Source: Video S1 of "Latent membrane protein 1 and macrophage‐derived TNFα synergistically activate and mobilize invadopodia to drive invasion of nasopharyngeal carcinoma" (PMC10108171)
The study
The authors culture human nasopharyngeal carcinoma cells (NPC43) on fluorescent gelatin and test how macrophage-derived factors and Epstein-Barr virus (EBV) affect invadopodia, which are actin-rich membrane protrusions that digest matrix.

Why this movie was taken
It tests soluble macrophage products without macrophages present. EBV-positive NPC43 cells expressing LifeAct-mCherry (red, labels actin) sit on FITC-gelatin (green; dark areas mean gelatin has been digested). Three columns, left to right: conditioned medium ("sup") from M0 (unpolarized), M1-like or M2-like macrophages; the matching figure says the M1/M2 medium came from THP-1-derived macrophages. Top row: merge of red and green; bottom row: LifeAct alone. Text at right is a printed legend, not data. Live confocal imaging over 18 h; frame interval not given, no clock and no scale bar in the frames.

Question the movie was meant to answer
Do actin organization and the gelatin under the cell change over time in each conditioned medium, and do the three media differ?

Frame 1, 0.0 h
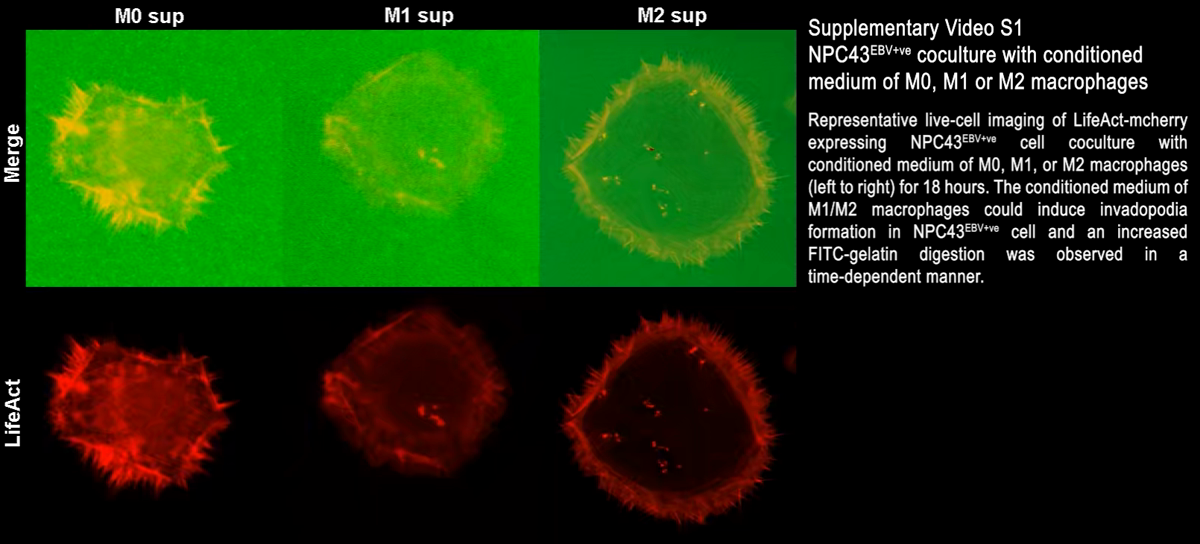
Each panel holds one EBV-positive carcinoma cell gripping a thin gelatin film, and all three films are still essentially intact. The one exception is a pinpoint dark spot at a central LifeAct punctum in the M2 cell, too small in a single frame to call digestion. The gelatin in M2 medium is dimmer, but evenly so and beyond the cell edge too, so this is a baseline difference rather than digestion.

In other invasive cells, invadopodia begin as ventral actin cores built by Arp2/3, N-WASP and cortactin. They become degradative once they recruit proteases, notably MT1-MMP. LifeAct reports the actin and loss of FITC reports proteolysis, so a mature invadopodium should be an actin spot that sits over, or leaves behind, a dark hole. The experiment asks whether soluble macrophage products alone can drive that step.

The three cells already differ. In M0 medium, actin lies mostly in peripheral spikes and bundles, with a diffuse haze inside and no distinct core-like spots. The M1 cell has a weaker edge and a small central cluster of puncta. The M2 cell is well spread, with a broad rim bristling with filopodia-like spikes and puncta scattered beneath an otherwise actin-poor interior. These puncta are probably invadopodium precursors, though actin on endosomes could look similar. With one cell per medium, starting differences may reflect cell-to-cell variation or exposure before filming.

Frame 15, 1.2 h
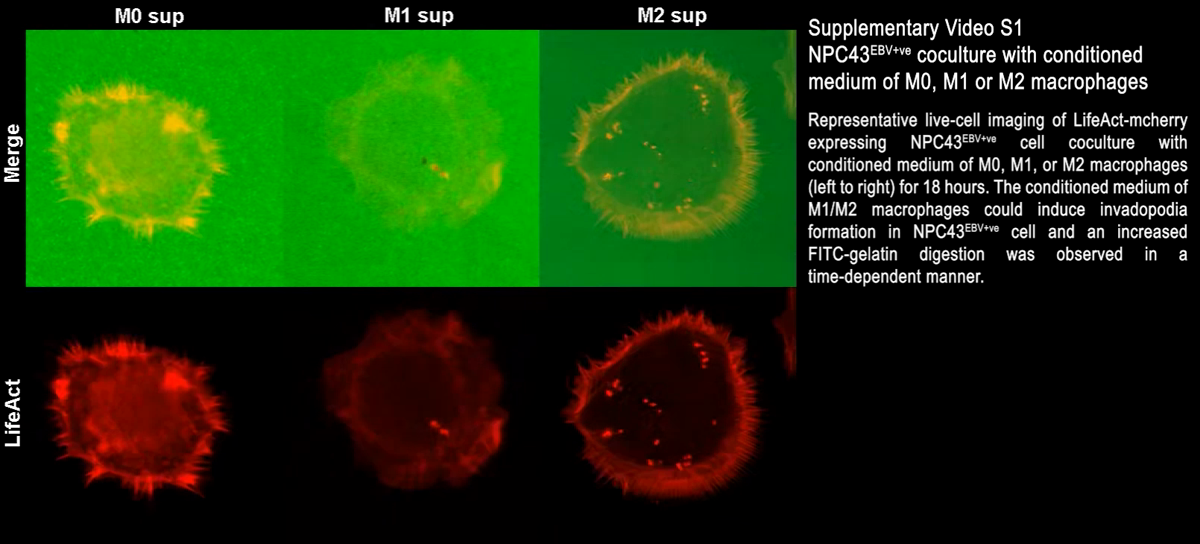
The M1 cell has probably begun cutting its matrix: by about 1.1 h a pinpoint dark spot appears in the gelatin beside its central actin puncta and remains at 1.2 h. The spot is slightly offset from the remaining actin, exactly where one punctum of the cluster sat earlier, as expected if a core digested the film and then disassembled or moved. The cell margin meanwhile ruffled and changed shape repeatedly, yet the puncta stayed under the cell centre, so the two actin networks seem to be controlled separately.

The M2 cell gains puncta near its margin while some older groups, notably a central pair, stay in place. Such persistence favours ventral invadopodium precursors over mobile endosomal actin. The pinpoint dark spot at its central puncta shows again at 0.6 h but is not steady, so sustained digestion is not established there. Cores may still lack enough surface protease, probably MT1-MMP, although actin lying over a very small hole could also hide it.

The M0 cell keeps rebuilding spikes and broad, short-lived cortical actin patches over intact gelatin, so active actin turnover alone is not producing digestion.

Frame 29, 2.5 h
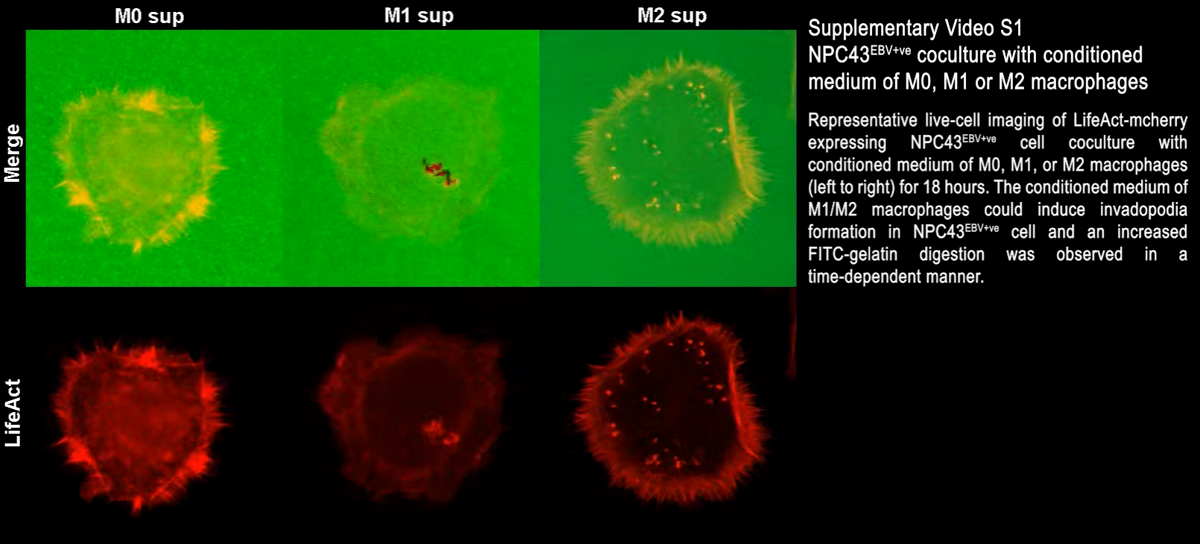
The M1 cell is now clearly degrading its matrix, which strengthens the earlier tentative reading. The first pinpoint hole itself hardly changes. Instead a second clearing opens directly under the neighbouring actin puncta from about 1.4 h, nearly triples in area between 1.9 and 2.5 h, and joins the pinpoint into one jagged track. The LifeAct cluster over it has become larger and looser. Actin lies among and alongside the cleared patches, so cores are probably turning over and re-forming next to old sites, each adding to a lasting scar. Sustained local delivery of protease, probably MT1-MMP, would explain why digestion stays confined there while the margin protrudes and retracts elsewhere.

The M2 cell assembles more puncta, now scattered along much of its inner margin, yet its film shows at most faint specks. Core assembly and proteolysis are therefore still poorly matched. One side has developed a curved actin band, probably a contractile bundle or membrane fold.

The M0 cell has gathered some edge spikes into straighter bundles between corners, suggesting cortical tension, without digesting gelatin.

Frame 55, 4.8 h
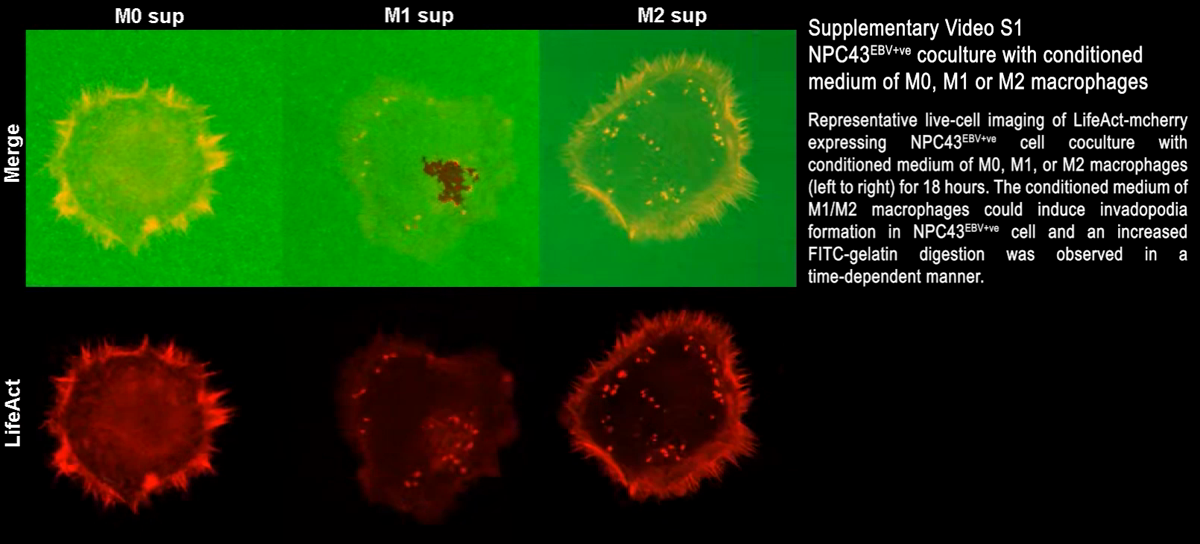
The M1 cell is widening its digestion site by adding more cores around it: the narrow track filled out into a broad, ragged patch by 4.4 h, while the LifeAct cluster over it spread into many separate puncta. The patch grows by merging small cleared areas and stays within the cluster's territory, which favours short-range, probably membrane-bound protease over diffusing enzyme. From about 4.0 h the cell also assembles puncta far from this site, near its margin. The gelatin there is still intact, so these are probably young precursors that have yet to gain proteolytic activity.

The M2 cell keeps its many puncta, but only tiny dark specks appear near its centre from about 3.6 h, perhaps its first weak digestion. Its curved actin band disperses by 4.0 h, so it was a transient cortical structure.

The M0 cell repeatedly remodels its spikes and edge bundles without forming distinct ventral puncta or holes.

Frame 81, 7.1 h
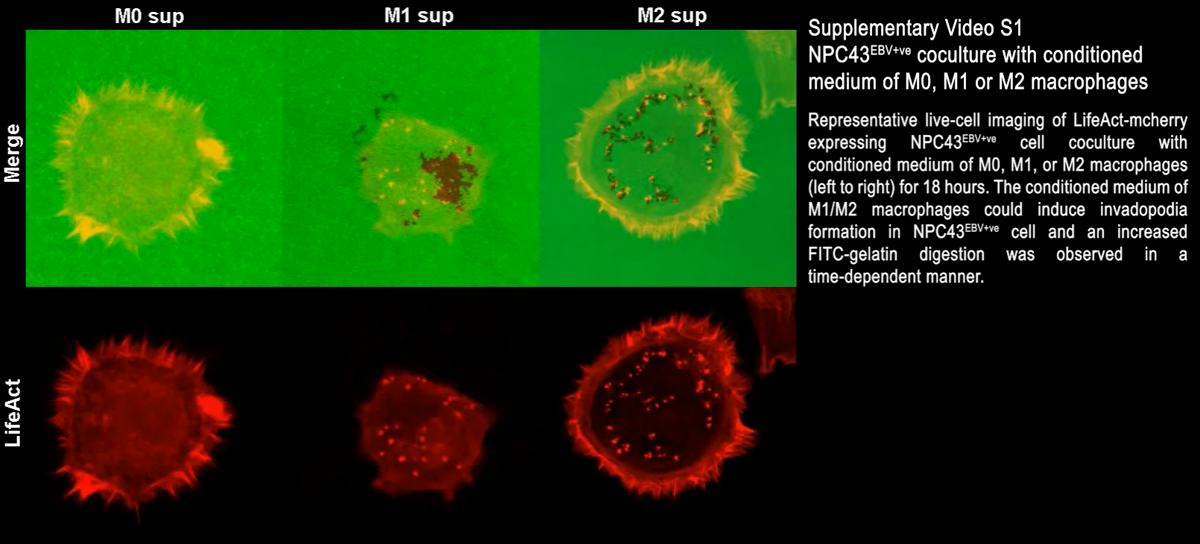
The M2 cell has now matured many of its long-standing actin puncta into degrading invadopodia. Small dark holes emerge from about 5.6 h, then multiply quickly after 6.1 h and partly join by 7.1 h, beside or under the puncta along the inner margin and in the interior. Its earlier mismatch was therefore largely a delay: cores assembled hours before digestion spread, probably while they accumulated surface protease such as MT1-MMP, though detectable gelatin loss also takes time to build up.

The M1 cell's distant puncta, suspected precursors earlier, follow the same course, with new holes near the margin from about 5.6 h, 1.5 to 2 h after the puncta gathered. The cell then draws in its edge and loses almost half its spread area, leaving some holes on bare gelatin, so they are lasting scars. Its original patch grows by roughly another third, mostly before 6.1 h, and then levels off while discrete puncta spread across the cell, suggesting that activity is shifting to new sites.

The M0 cell keeps remodelling spikes and builds a dense edge patch by 7.1 h, still over intact gelatin.

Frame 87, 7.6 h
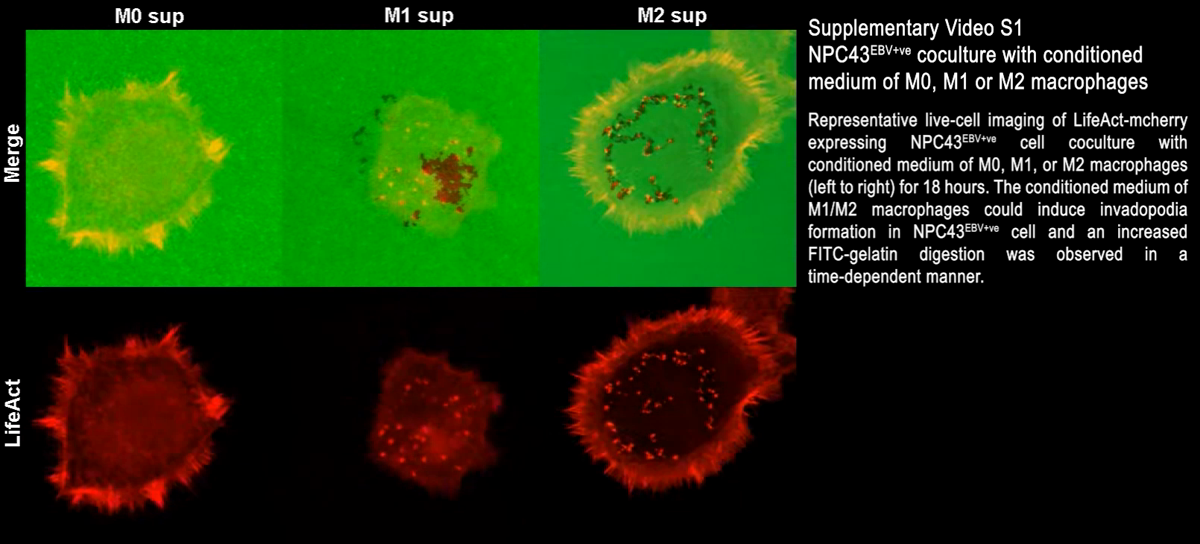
The M2 cell is redirecting its cortical actin toward a neighbour while leaving its invadopodia anchored. The neighbour meets its margin at about 7.3 to 7.4 h. The M2 cell then spreads toward it, and the edge beside the contact bows inward along a bright actin arc, probably a contractile cable strung between two attached points. By 7.6 h the contact has broadened, though a true junction and simple overlap look the same here. Most ventral puncta barely shift during this remodelling and still sit over or beside their holes. Digestion runs on at full pace meanwhile: the cleared area grows by about half in these 30 minutes. This supports matrix-anchored cores controlled separately from the cortex. Contact signalling could now influence this cell, complicating later comparison between media.

The M1 cell protrudes and retracts around persistent puncta, with little new digestion. The M0 cell dismantles its dense edge patch by about 7.3 h and rebuilds corner spikes over intact gelatin, so that patch was transient cortical actin, not an invadopodium.

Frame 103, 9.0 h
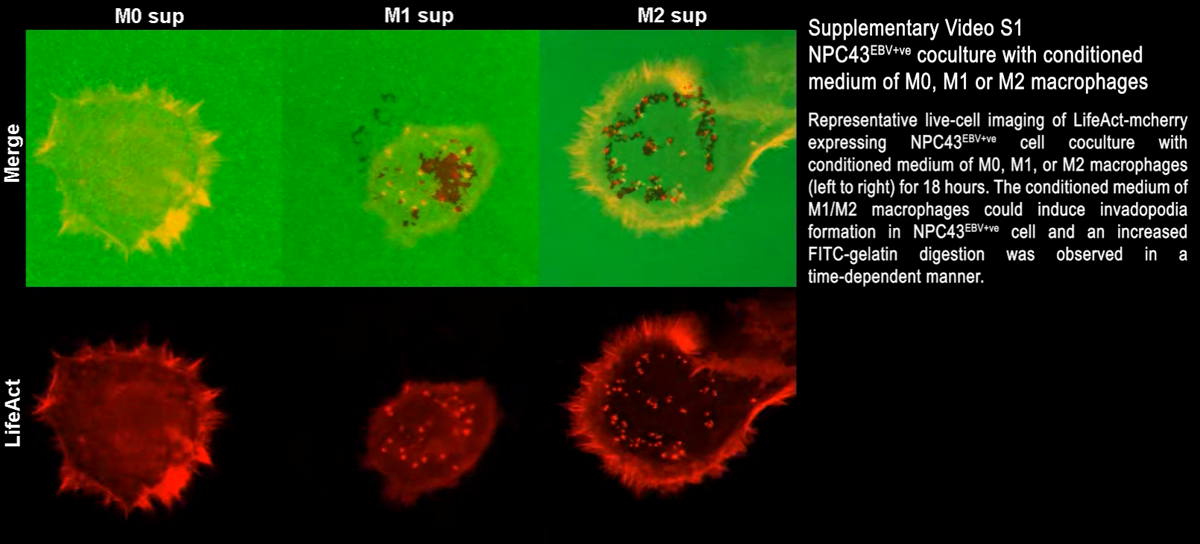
The M2 cell keeps digesting at established invadopodia while remodelling its contact with the neighbour. Its holes deepen and join into short tracks along the inner margin, and the cleared area grows by about two thirds while the number of puncta stays nearly constant. It is therefore probably working existing sites, with cores shifting slightly or re-forming beside old holes. Meanwhile the side facing the neighbour is drawn into a tapering extension with a strongly concave, actin-lined edge, consistent with tension across an adhesive contact. A dense actin focus appears beside the contact at 9.0 h, perhaps a ruffle or local contraction. The puncta ring is largely undisturbed, again separating cores from cortex.

The M1 cell becomes more compact and extends a slender process at 8.7 to 8.8 h that is gone by 9.0 h. Its main patch does not widen, but pinpoint holes open under its persistent puncta beside that patch from about 8.5 h. These cores had stood over intact gelatin since about 7 h, so they too become degradative only after a delay.

The M0 cell shifts cortical actin between edge sites, building a large patch on one flank from 8.6 h, and still digests nothing visible.

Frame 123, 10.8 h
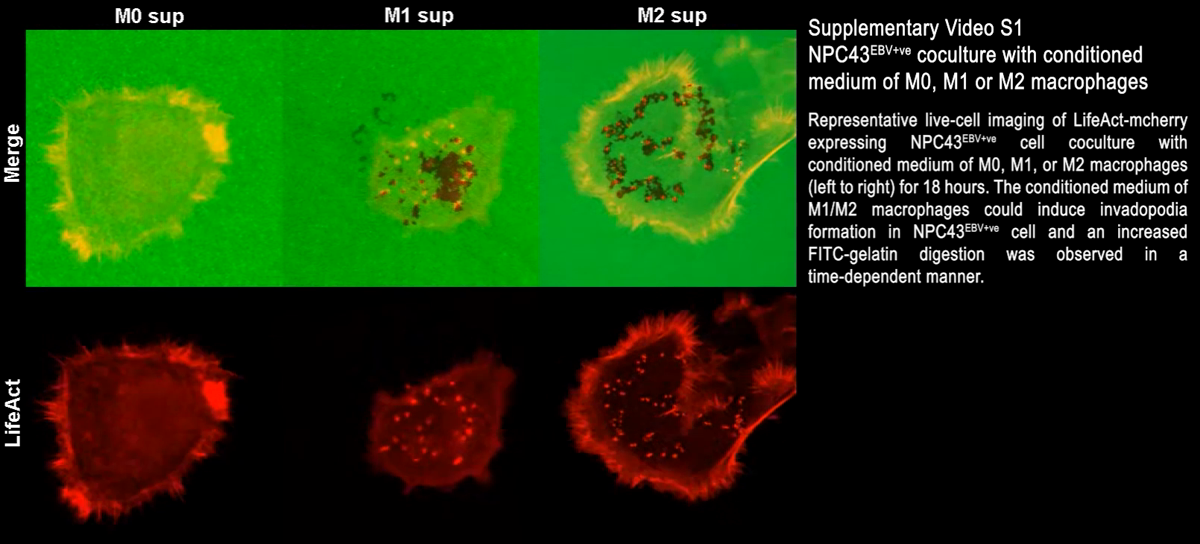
The M2 cell is extending its invadopodial zone into the region spreading toward its neighbour. From about 9.4 to 9.8 h, LifeAct puncta appear between the old ring and the concave edge, over intact gelatin. Small holes open among them by about 10.5 h, so these cores needed only about an hour, far less than the first ones. The cell may by now hold a readier supply of protease. Older holes meanwhile join into longer tracks. The dense focus beside the contact disperses by 9.9 h, so it was transient, while the actin cable along the concave edge persists, consistent with sustained tension. From about 10.1 h a lacy actin border crosses the cell beside the ring, perhaps a ruffle or the neighbour's overlapping edge.

The M1 cell reshapes repeatedly around lasting puncta. Its main patch is unchanged, but small holes under the separate puncta multiply and enlarge, so digestion has moved to them. Its abandoned holes, now bare for over 3 h, have not enlarged, favouring protease that stays with the cell.

The M0 cell's flank patch seems to travel along the adjacent margin, briefly forming a pointed protrusion at 9.9 h before broadening and then shrinking, which suggests a moving zone of actin assembly. Its gelatin remains intact.

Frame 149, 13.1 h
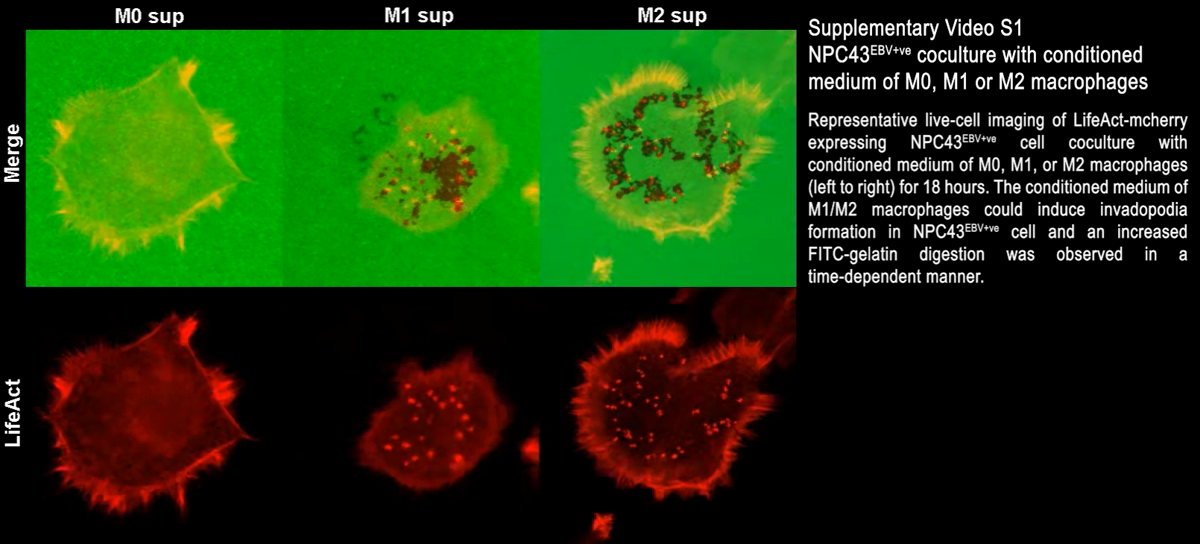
The M2 cell has matured the puncta it built toward its neighbour into degrading invadopodia. The small holes among them become distinct by 11.0 to 11.3 h and join into a cleared cluster by about 12 h. From the puncta's first gathering, detectable digestion took about 1 h and a broad clearing about 2 h, which supports core assembly preceding proteolysis, probably while MT1-MMP accumulates. Total cleared gelatin grows by about a third. Meanwhile the concave actin cable is lost by about 12.0 h and a spiky, protrusive margin replaces it. The internal lacy border shrinks from 11.8 h and is gone by about 12.8 h, leaving a notch between two lobes. Tension across the contact has probably relaxed, perhaps through partial detachment, yet many older cores hold position.

The M1 cell changes shape around persistent puncta. The small holes beneath them enlarge, and those nearest the main patch fuse with it, so the patch gains mainly by merger.

The M0 cell disperses its flank patch by 11.2 h and by 13.1 h has straight edge bundles between pointed corners, suggesting cortical tension between adhesions. One interior actin spot at 12.0 h soon vanishes without leaving a hole, so the gelatin stays intact.

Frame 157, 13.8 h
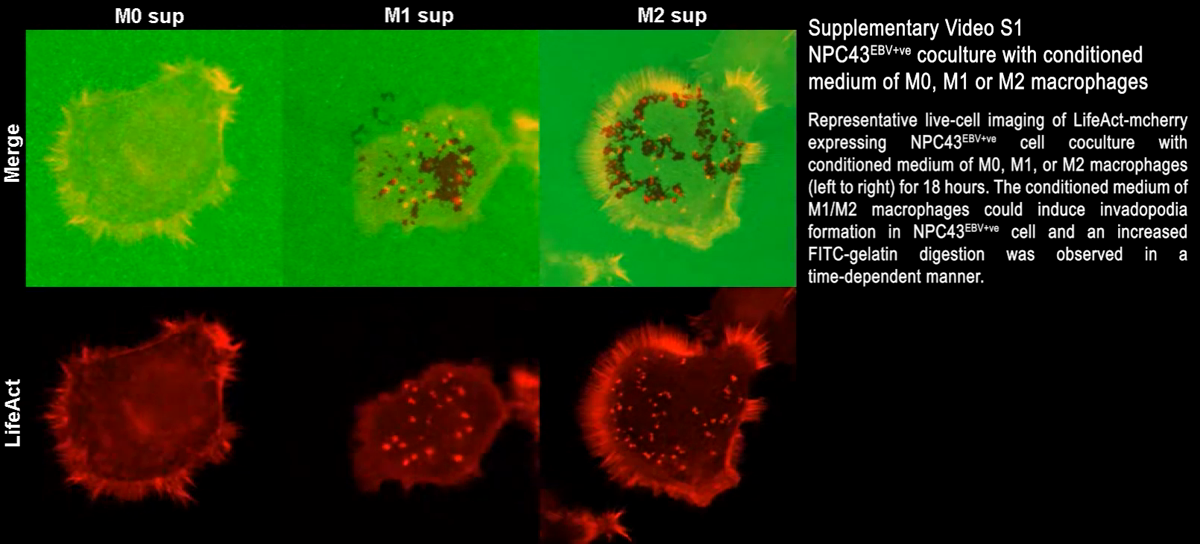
The M2 cell shifts protrusive actin around its margin while its invadopodia stay put. Where its lobe meets the neighbour, a dense fan of LifeAct-rich actin appears by 13.4 h and shrinks to spikes by 13.7 to 13.8 h, probably a burst of branched assembly triggered or steered by contact. The flank below that lobe then loses most of its spikes and draws inward around one remaining tuft, as if held there by adhesion, while the opposite rim becomes denser. Most ventral puncta keep their places over or beside existing holes, which change little in this short time.

The M1 cell now also acquires a neighbour, whose actin-rich edge advances until the two appear to touch at 13.8 h, though overlap cannot be excluded. Its puncta persist and its patch barely grows. Contact is therefore no longer peculiar to the M2 cell, and in both cells it followed the onset of digestion: by under 2 h after clear holes in the M2 cell and by more than 12 h in the M1 cell.

The M0 cell loses its straight edge bundles and pointed corners, suggesting relaxed cortical tension, over intact gelatin.

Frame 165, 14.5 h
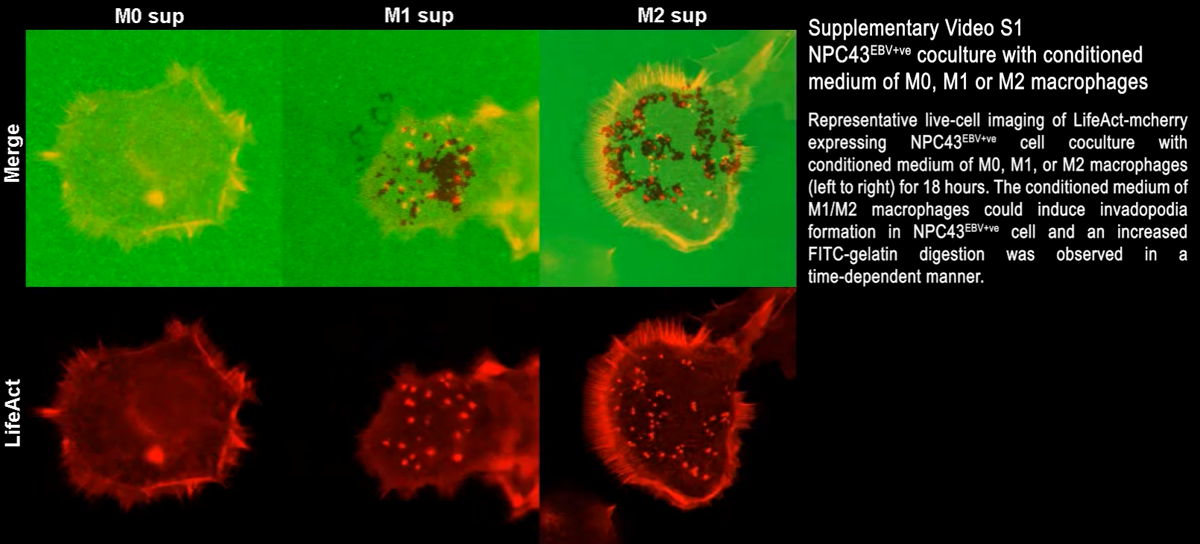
The M2 cell is assembling new ventral cores again, this time in its lower lobe, beyond the older digested ring. After one early punctum, several more gather from about 14.3 h and spread toward the margin by 14.5 h, mostly over gelatin that is still intact. A faint dark streak already lies beside the earliest. The rest are probably young invadopodia without enough protease activity yet, and the delay of about 1 h seen on the neighbour-facing side predicts holes soon. The margin beyond them changes from ragged spikes to a smooth actin arc, suggesting a contractile bundle. At the neighbour, the notched lobe gives way to a tapered contact with lengthwise actin fibres, consistent with renewed tension, while older cores hold position.

The M1 cell's contact widens from a narrow bridge, with an actin focus at 14.1 h, into a broad junction or overlap. Its puncta persist and its patch is essentially unchanged.

The M0 cell rebuilds straight edge bundles, so the relaxation was brief. A large interior actin spot appears by 14.5 h without a hole; it could be a new core or a transient actin cluster like the one at 12.0 h.

